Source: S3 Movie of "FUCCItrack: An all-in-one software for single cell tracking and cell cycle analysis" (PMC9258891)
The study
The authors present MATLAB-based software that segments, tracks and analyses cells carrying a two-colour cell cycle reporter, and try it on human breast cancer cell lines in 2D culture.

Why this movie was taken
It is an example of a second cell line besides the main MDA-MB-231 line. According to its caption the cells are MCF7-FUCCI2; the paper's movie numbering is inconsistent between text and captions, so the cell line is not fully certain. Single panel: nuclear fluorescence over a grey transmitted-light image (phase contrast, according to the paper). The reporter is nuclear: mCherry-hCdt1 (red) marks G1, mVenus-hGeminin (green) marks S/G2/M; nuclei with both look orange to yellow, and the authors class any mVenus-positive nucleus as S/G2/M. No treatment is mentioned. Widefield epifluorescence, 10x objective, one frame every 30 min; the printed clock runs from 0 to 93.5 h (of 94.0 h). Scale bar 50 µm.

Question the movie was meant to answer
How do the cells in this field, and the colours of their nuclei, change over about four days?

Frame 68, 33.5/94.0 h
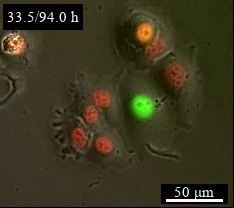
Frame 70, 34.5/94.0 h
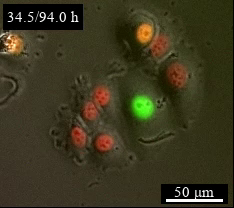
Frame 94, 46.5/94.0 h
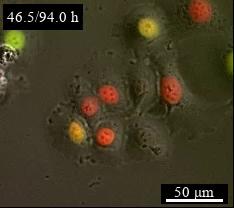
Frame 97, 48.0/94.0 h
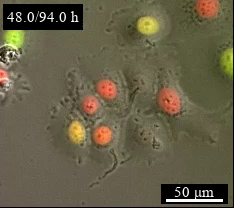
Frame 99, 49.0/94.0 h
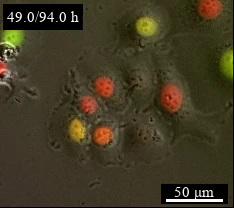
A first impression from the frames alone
A very long but apparently reversible S/G2 delay, much of it spent after hCdt1 has fallen. Seen: mVenus rises from about 25 h, the nucleus is mVenus-dominant by about 53-56 h, and it remains intact until after 87.5 h, when the cell rounds. About 30 of the roughly 64 h therefore follow strong mCherry loss. Other cells timed from the first mVenus gain took about 27-35 h. Established: G2 checkpoint activity can hold cells with high geminin before mitosis, and the delay can be reversible. Inference: late S or G2 is probably stalled. The reporter cannot separate these, and division at the field edge is inferred from a spreading mCherry-only cell at 90 h.

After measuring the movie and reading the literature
One untreated cell's doubled S/G2 before mitosis
One of six fully timed cells in an untreated breast cancer culture stayed in the DNA-copying and pre-division part of its cycle for about 64 hours, while the other five took 25.5 to 34 hours, and it then entered mitosis; why it was slow was not tested.

One of six fully timed cells (1 of 6) in this single field had an S/G2/M of about 64 h. The other five took 25.5, 27.5, 28, 32 and about 34 h. Three further cells were already mVenus-positive at the start and one had not divided by the end, so they could not be timed. What would explain the delay could not be tested: there is no PCNA, damage or CDK reporter, no light-dose series and no uncropped field.

The cell near the top edge is mCherry-only in the early frames in which it was tracked. mVenus-geminin begins to rise at 22-25.5 h for the lower thresholds. The nucleus is followed without a gap from frame 45 until rounding. Green falls at 87-88 h in a flat cell, the cell rounds at 88.5 h, and a mCherry-only product respreads from 90 h. Granddaughter A goes through the same order and visibly gives two daughters. Mitotic entry of the focal cell is therefore well supported; its second daughter lies outside the picture and is inferred.

The first reader's interpretation is only partly supported. mVenus rose from 10% to 50% in 10.5 h (others 5.5-9), then took 25 h to 90% (others 7-12.5) and 29 h more to mitosis (others 7-22). The later steps are stretched most, but one comparator also spent 22 h in the last, and the late focal signal fluctuates and is cut by the edge. mCherry loss cannot place the stall: cells entered mitosis with 95%, 74%, 52%, 30% and, in the focal cell, 18% of peak. The focal mCherry peak is clipped as well. 'Reversible' is fair only in that the cell entered mitosis; an arrest was not shown.

The four other movies are MDA-MB-231 and contain no such delay. Fig 3 gives MDA S/G2/M up to about 30 h; S4 Fig gives one MCF7 cycle of about 30 h. The text read does not mention the slow cell.

The nearest opened paper, PMC6423720, shows that G1 and G2 vary widely between untreated human cells; PMC6436092 shows that endogenous replication stress slows S phase. Ordinary variation and a mild checkpoint delay remain about equally likely. Full-power imaging may contribute, but neighbours under the same light were twice as fast. A neighbour overlapping or wrapping the cell at 25-38 h is a curiosity: MCF7 entosis is known, yet most of the delay came after they separated. What is new is one further, long example of a known kind.

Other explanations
These concern whether the observation is real:
1. Tracking swap or another cell rounding: continuous track from frame 45 to rounding; only the last part is cropped. About 0.03.
2. Onset dated early by spill-over from the green mitotic neighbour: costs 2-4 h at most and leaves 60 h. About 0.02.
3. Death, or slippage to one binucleate cell, instead of division: the colour and shape sequence matches A, and the product respreads, but the second daughter is not seen. About 0.1.
These concern cause (shares as in best_explanation):
4. Ordinary tail of a broad S/G2 distribution, 0.45: fits the other slow cells; cannot be told from 5 with one cell and five comparators.
5. Mild checkpoint delay, spontaneous or light-aggravated, 0.40: fits the late stretching; 100% LED in both channels every 30 min; against light alone, equally exposed neighbours were about twice as fast; no damage marker.
6. Poor adhesion, 0.08: cell compact and phase-bright until about 26 h and flattened by about 40 h; against, the largest slowing comes after flattening.
7. Transient cell-in-cell contact, 0.04: see novel case.

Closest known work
Nearest opened: PMC6423720 (passages): untreated RPE, U2OS and H9, mean S 7.6-10.1 h, G2 3.4-4.0 h, G1 and G2 highly variable between single cells. Same: intrinsic variation in phase length. Differs: PCNA separates S from G2; no MCF7. What is left as new is only one MCF7-FUCCI2 example with a 64 h S/G2.
PMC6436092 (passages): endogenous replication stress slows S phase through ATR in unperturbed cells. Same: a possible cause. Differs: cause measured there, not here.
PMC2747574 (passages): 55 of 58 untreated S-phase MCF-7 cells divided in a 48 h recording. Same line, no FUCCI; the passages read do not show a 60 h delay.
PMC5505699 (passages): MCF7 mitotic entosis under basal conditions; death is the predominant inner-cell fate. Relevant to the novel case only.
Not opened, abstracts only: PMC4202296 (irradiated HeLa-FUCCI, long green phase read as G2 arrest); PMC5364389 (natural S-phase damage, p21 in mother G2 and daughter G1).

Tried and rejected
Tracking swap, spill-over, mVenus clipping and repeated frames were tested and do not explain the duration. mCherry clipping was found and makes half-loss times approximate. mCherry fall as a late-S/G2 marker was rejected. The automatic track of granddaughter C failed in a check, was contaminated early in a check, and was redone in a check. Nuclear area was measured but is unreliable near the top edge and gave no test. The reader's comparator range of 27-35 h was re-measured as 25.5-34 h.

